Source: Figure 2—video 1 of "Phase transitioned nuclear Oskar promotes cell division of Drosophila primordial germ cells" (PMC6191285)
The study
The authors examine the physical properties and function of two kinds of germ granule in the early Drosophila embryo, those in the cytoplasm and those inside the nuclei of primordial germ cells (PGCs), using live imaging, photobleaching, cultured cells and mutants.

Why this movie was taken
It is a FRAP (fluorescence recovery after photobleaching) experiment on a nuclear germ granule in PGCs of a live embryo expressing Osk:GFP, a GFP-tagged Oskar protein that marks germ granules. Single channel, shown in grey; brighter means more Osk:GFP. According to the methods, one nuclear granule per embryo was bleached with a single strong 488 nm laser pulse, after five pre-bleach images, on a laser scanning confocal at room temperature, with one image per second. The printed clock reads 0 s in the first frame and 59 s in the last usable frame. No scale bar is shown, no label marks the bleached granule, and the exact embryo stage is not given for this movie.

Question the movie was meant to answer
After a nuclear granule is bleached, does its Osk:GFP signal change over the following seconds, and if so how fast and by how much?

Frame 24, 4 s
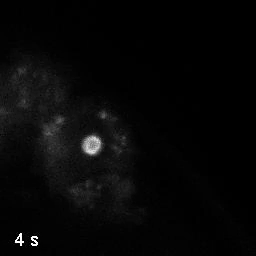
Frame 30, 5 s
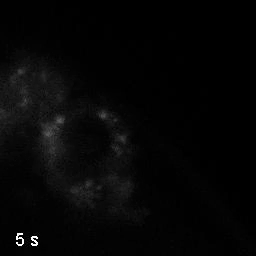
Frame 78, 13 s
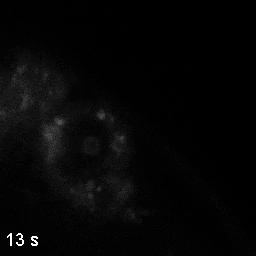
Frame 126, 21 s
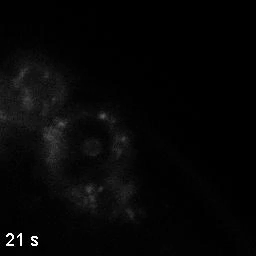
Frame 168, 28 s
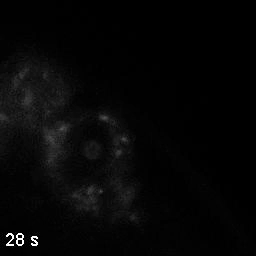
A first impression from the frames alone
Osk:GFP returns as a ring first, then the granule fills in. Seen: from about 8 to 11 s the returning signal is a faint ring around a darker centre. By about 22-28 s the disc is nearly even, with only the modest rim excess it had before the bleach. The background describes overall recovery and does not predict this spatial order. Inference: Oskar may enter at the surface and spread or exchange inward over some ten to twenty seconds, or core sites may exchange more slowly than shell sites. Rapid internal mixing with entry limited at the surface would fill the disc evenly, so this order would suggest that transport or exchange inside the granule is slow. The signal is weak and noisy, which limits confidence.

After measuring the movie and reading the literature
Bleached granule's ring is mostly its own shape
In the one bleached fly germ-cell granule filmed, the returning Oskar signal first looks like a faint ring with a dim centre that evens out over about 10-15 seconds, but the ring cannot be told apart from the granule's normal rim-bright look before bleaching.

The deciding tests are missing. Whether Oskar enters nuclear germ granules at the surface and moves inward slowly needs raw profiles from many granules, or half-bleached embryo granules. Here there is one granule in one compressed movie, and the best available comparison did not support the claim.

What is seen. These granules are often hollow, brighter at the edge. After bleaching the signal returns as a faint ring. Rim over centre was 1.21 before the bleach, 1.67 at 8-9 s, 1.34 at 12-14 s and about 1.15 from 22 s. Raw early ratios beat noise simulations built from late and pre-bleach images. Fitted half-times were 5.8 s for the centre and 4.1 s for the rim.

What goes against it. The first post-bleach image already holds a trace of ring. Once it is subtracted, as the authors do, centre/rim at 6-14 s is 0.79 against 0.86 before the bleach, difference -0.08 with an interval spanning zero. Early is clearly below late (0.95), but the late granule is flatter than the pre-bleach one, so focus, display or a larger mobile core share could contribute. The centre deficit is under one grey level.

The only other testable movie is one bleached granule in a cultured cell. Its ring returns at once and its centre/rim ratio stays near the pre-bleach 0.60. That is weak evidence: simulations show it would exclude a centre delay of about 4 s but not about 2 s, and exponential fits to its first 35 or 45 images even give a slower centre. It neither repeats the finding nor refutes it. A sphere model disfavours very slow internal diffusion under its assumptions but fits poorly, so it gives no number.

In print. The paper plots whole-granule recovery and shows a faint ring in an inset without comment. It already infers slow internal rearrangement, from half-bleached cultured-cell granules: 86.6 s against 10.2 s. Reading radial recovery after bleaching a whole condensate is established (PMC8580480), and theory says when gradients should appear (PMC13645380). What is left as new is one granule's rim-against-centre time course.

Verdict. The early ring is in the pixels and is mostly the granule's own shape. A one to two second rim-first lag in this granule is possible. Slow transport over ten to twenty seconds is not supported, and no cause has been tested.

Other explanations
1. Slow inward diffusion from the surface (about 15-20%). For: sign of the trend. Against: a sphere model (assumed radius 0.85 um, assumed blur) fits best at D of 0.1-0.3 um2/s, near-immediate mixing; D of 0.01 or lower predicts centres of 0.24-0.46 at 6-8 s where 0.77 +/- 0.09 was measured. All fits are poor (chi-square 35 or more), so no D is claimed. The S2R+ early/late ratio of 0.96 excludes a 4.3 s time shift of the centre (simulated 0.06-0.72) but not a 2.3 s shift (0.44-1.07).

2. Core sites exchanging more slowly, or with a larger mobile share (about 10-15%). For: would let the late centre exceed its pre-bleach share. Against: one granule, tiny amplitude; no direct test.

3. Z-drift or rotation of an uneven granule (about 20%). For: 14 px drift; pre-bleach rim differs by quadrant, 156-193. Against: radius nearly constant. No z data.

4. Display or compression non-linearity (about 25%). For: recovery here is about 10% of pre-bleach against a published mean mobile fraction of 38.8%; signal 4-10 grey levels. Against: the null used real late-image residuals, though not matched for compression.

5. Deeper bleach at the centre: the first post-bleach image leans that way, within noise.

Causes can combine, so figures overlap.

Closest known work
Nearest: PMC6191285 (source, opened): same granule and movie; whole-granule curves and, in S2R+ cells, slow internal rearrangement from half-bleaching. Left as new: only the measured rim-against-centre time course of this one granule.
PMC8580480 (opened, passages): bleaches whole PGL-3 and other condensates in vitro and fits radial recovery from the boundary inward. Same readout, clear gradients, different sample; warns of optical artefacts at the edge.
PMC13645380 (opened, passages): dense-phase diffusion-limited exchange gives gradients, other limits give uniform recovery. Theory and DNA nanostars, not Oskar.
PMC9758202 (opened, passages): calibrated half-bleaching for internal mixing, including nuage granules; not Oskar nuclear granules.
PMC12009431 (hollow TFG condensate): title and opening only, not opened.
Searches in checks returned no rim-against-centre FRAP of Oskar nuclear granules.

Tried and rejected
First crop missed the granule (redone). Free tracking of the bleached S2R+ granule jumped to a neighbour; replaced by backward template tracking. Its apparent early rim excess came partly from a bright cap at the top in the first post-bleach image and neighbour haze; it was absent after sector analysis and post-bleach subtraction. Diffusion model: no acceptable fit. An unbleached S2R+ neighbour kept centre/rim at 0.78-0.87. Dropped on re-check: the claims that S2R+ rules out a lag, that its granule is larger (no scale), and that its recovery is evidence for exchange throughout the shell. The S2R+ power test did not support them.

